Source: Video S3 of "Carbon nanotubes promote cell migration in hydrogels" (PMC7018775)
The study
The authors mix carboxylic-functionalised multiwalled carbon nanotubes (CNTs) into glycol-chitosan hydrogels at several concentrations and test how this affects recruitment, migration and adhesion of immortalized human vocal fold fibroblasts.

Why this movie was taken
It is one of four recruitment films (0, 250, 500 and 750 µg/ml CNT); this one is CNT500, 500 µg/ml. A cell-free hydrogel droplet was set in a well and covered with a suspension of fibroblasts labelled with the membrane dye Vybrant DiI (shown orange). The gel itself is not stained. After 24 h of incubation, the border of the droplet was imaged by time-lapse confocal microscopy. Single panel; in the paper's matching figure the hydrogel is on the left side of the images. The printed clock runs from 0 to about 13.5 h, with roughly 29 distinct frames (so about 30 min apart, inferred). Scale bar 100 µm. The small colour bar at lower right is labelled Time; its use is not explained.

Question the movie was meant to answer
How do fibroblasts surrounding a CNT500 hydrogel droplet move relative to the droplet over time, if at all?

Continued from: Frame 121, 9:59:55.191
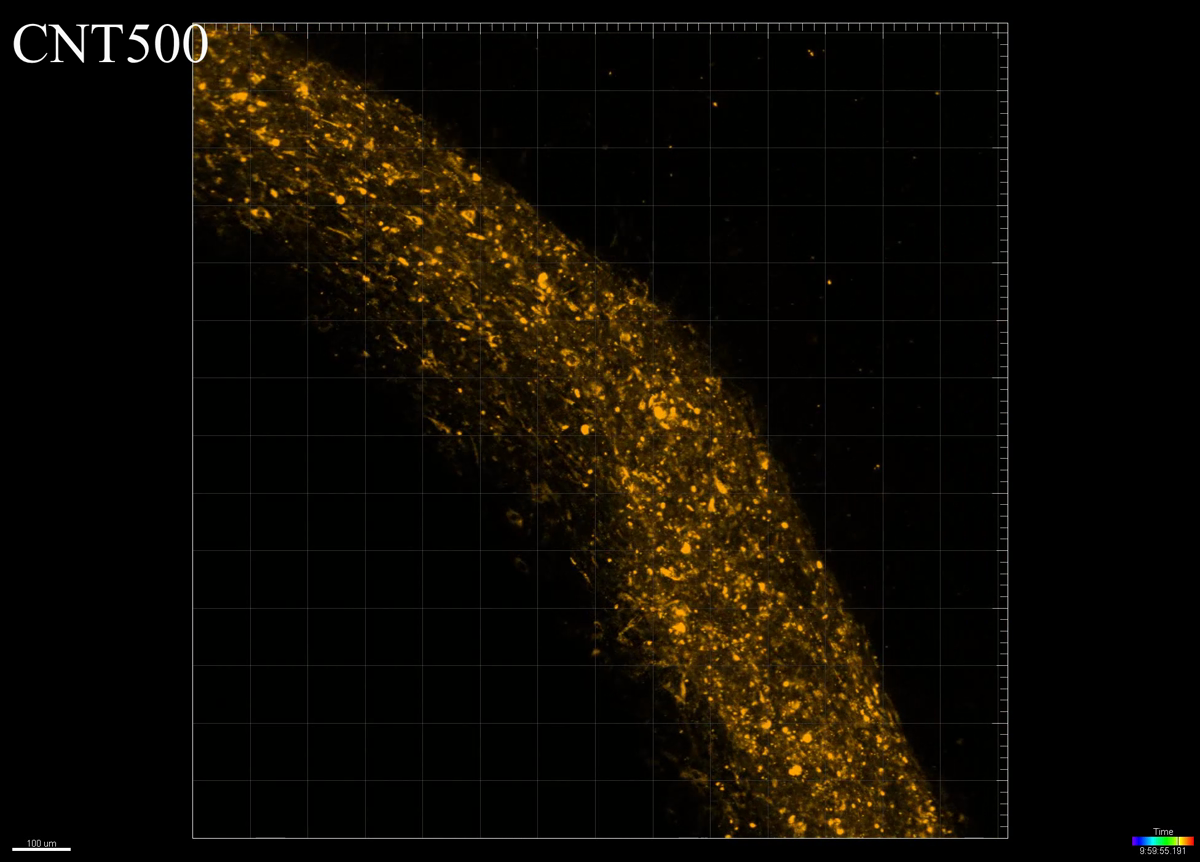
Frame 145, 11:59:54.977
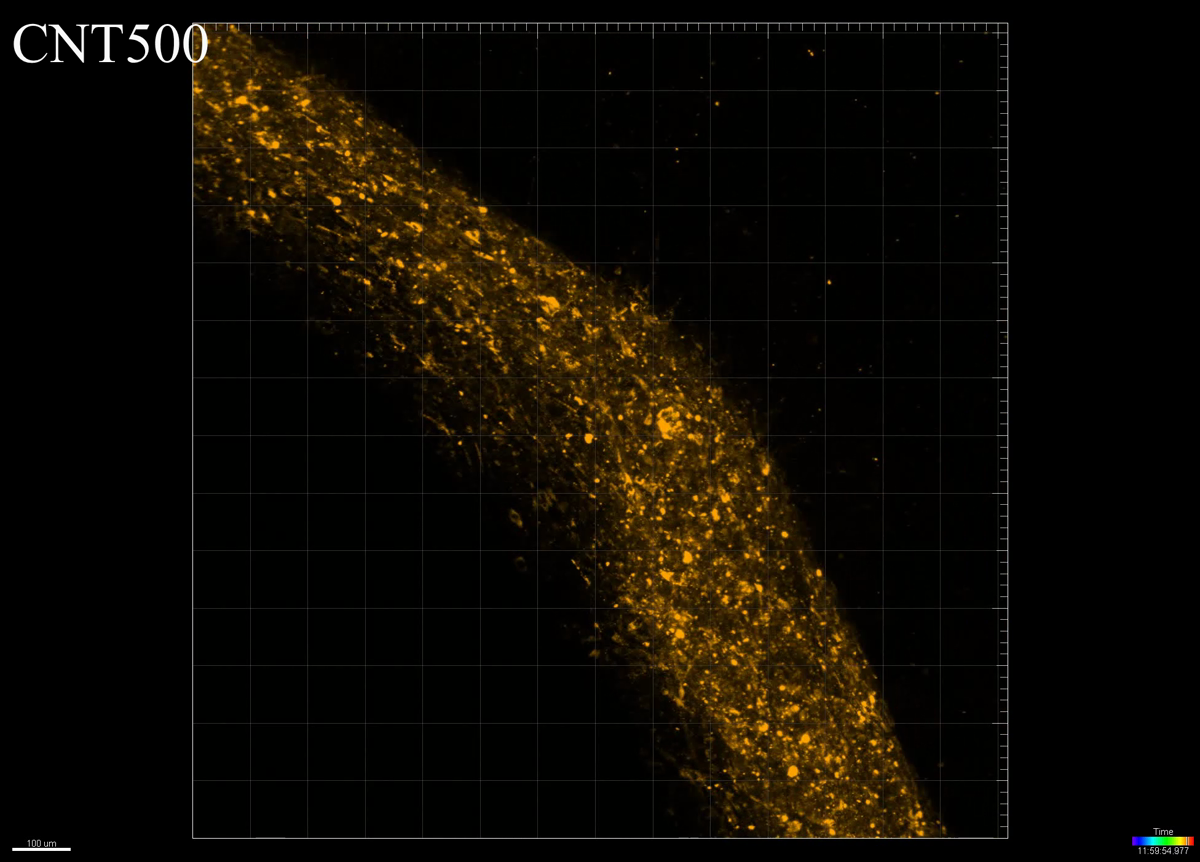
The fibroblast sheet keeps contracting along its upper free margin at the faster rate it had reached by 10 h, which fits active myosin tension, or tissue yielding under load, better than simple passive relaxation. Cells at that margin move about 35–55 µm in 2 h, roughly 0.3–0.45 µm per minute, without clear further acceleration. Their path now has a strong inward component toward the presumed gel, yet the outermost ring-shaped cells on the inner front stay put. The upper band therefore thins, its free edge retreating by almost 40 µm, while a pair of its cells separates by about another 9%. The clump-to-lower-cell distance shortens by about 4%, so tissue is still being pulled from the upper half and packed below.

The mid-band clump moves about 25–30 µm and opens into a rosette, probably as its cells rearrange or tilt in depth. The shoulder stops bulging and draws back by about 10 µm, so inward retraction is beginning to reach the middle of the band; fine processes still project from it onto the bare well. Cells a little behind the inner front also creep inward by several micrometres, so the sheet packs against its outermost anchored cells. None visibly crosses into the presumed gel.

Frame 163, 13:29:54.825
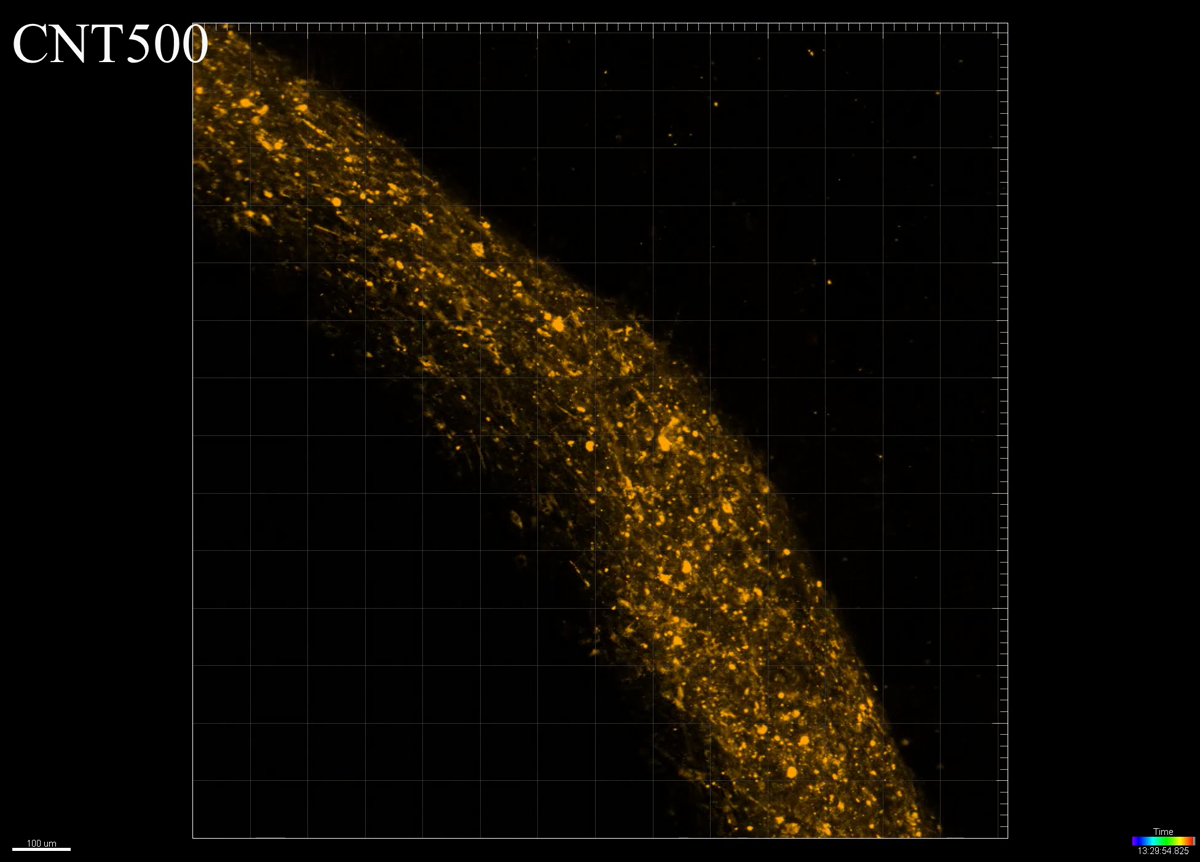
The fibroblast sheet is still contracting when the film ends, and its fastest zone has spread from the upper margin down to the shoulder. Cells at the shoulder margin move up to about 45 µm in 90 min, reaching roughly 0.5 µm per minute in the last half-hour, more than twice their pace in the previous 2 h. Their motion points about as much inward as along the band, and the shoulder's free edge retreats by about 30 µm, so the bulge collapses toward the presumed gel. The upper margin continues at 0.3–0.4 µm per minute. This late spread is better explained by continuing myosin work, or by anchorage yielding step by step, than by a fold simply relaxing.

Several bright puncta on the well and the outermost ring-shaped cells at the inner front stay fixed, which rules out stage drift. The upper band stretches by about another 4% lengthwise, while the lower half shortens by about 3%. The mid-band rosette partly closes again, probably by tilting in depth, so its opening was not lasting rearrangement.

Over 13.5 h the fibroblasts draw collectively toward an edge held by a few outermost cells, probably at the gel border. Just behind them the tissue has crept inward by some 20–40 µm since the collapse and filled in the sparse zone, yet no cell visibly passes the outermost ones. Attraction to the gel itself is not demonstrated.

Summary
Fibroblasts that grip one another and a shared matrix can transmit tension as a single tissue, which moves wherever its anchorage is weakest. At 0:00 these vocal fold fibroblasts cover the well up to a front facing the presumed droplet. By 0:30 their outer side has peeled away and collapsed inward, carrying the bright clump about 200 µm, while landmarks on the inner front stay almost fixed. From 0:30 to about 6 h, the curved band takes up a loose outer lobe, which slows from above 0.5 µm per minute and probably folds under or leaves focus. The free side then shears along the band at about 0.2 µm per minute, and fine processes fray its once smooth edge. Between 8 h and 10 h the upper margin speeds up, reaching 0.3–0.4 µm per minute and turning inward. After 12 h the fast zone spreads to the shoulder, which collapses inward at up to about 0.5 µm per minute. The upper half thins and stretches while the lower half packs. Neighbours largely keep their order, favouring collective contraction over individual migration. Its molecular driver is inferred.

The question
The movie answers this partly. The fibroblasts move collectively toward the presumed droplet border, mostly between 0:00 and 0:30, when hundreds of micrometres of well are vacated. Later movement is slow and largely along the band, with renewed inward retraction from 8 h to 13.5 h. The outermost inner cells stay where they began, but tissue just behind them creeps inward by some 20–40 µm and fills the sparse zone. The cells thus pack against a held edge without visibly invading. Because the gel is unstained, that edge cannot be confirmed as its border, and dim cells inside could be missed. The films with 0, 250 and 750 µg/ml nanotubes show the same collapse in the same interval, each toward the cell-free side. So the collapse neither needs nanotubes nor shows attraction to them; it looks like detachment and recoil set off by a shared event. Any effect of nanotube dose must be sought in the slower movement afterwards, and one film per dose cannot establish it.

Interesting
1. The sheet peels within one frame interval, in all four films alike, leaving sparse puncta on the well. Cohesion probably exceeded adhesion to the well, and handling or a medium change at the start could be the common trigger (fairly sure it was shared, unsure what it was). Fibroblast layers elsewhere peel in minutes after such disturbance, even with actin remodelling blocked (PMC13274700). Imaging every minute from before the disturbance, on fibronectin-coated wells, with and without myosin inhibition, would separate stored tension from active pulling.

2. A few outermost cells hold their place for 13.5 h while tissue behind them pulls and creeps inward. Glycol-chitosan alone holds fibroblasts poorly (PMC5773686), and the nanotube-free film also keeps its inner edge, so they may grip the well at the gel's rim, adsorbed protein or their own matrix instead. I am sure of the anchorage, but unsure what they hold. A fluorescent gel, depth sections, and paxillin and fibronectin staining would show it.

3. The band deforms unevenly: the upper half stretches, the lower half packs, and a late fast zone passes from the upper margin to the shoulder. This suggests active contraction, or anchorage yielding step by step (fairly sure of the pattern, unsure of the cause). Tracking nuclei while imaging myosin and collagen, then cutting the margin with a laser to measure recoil, would test it.

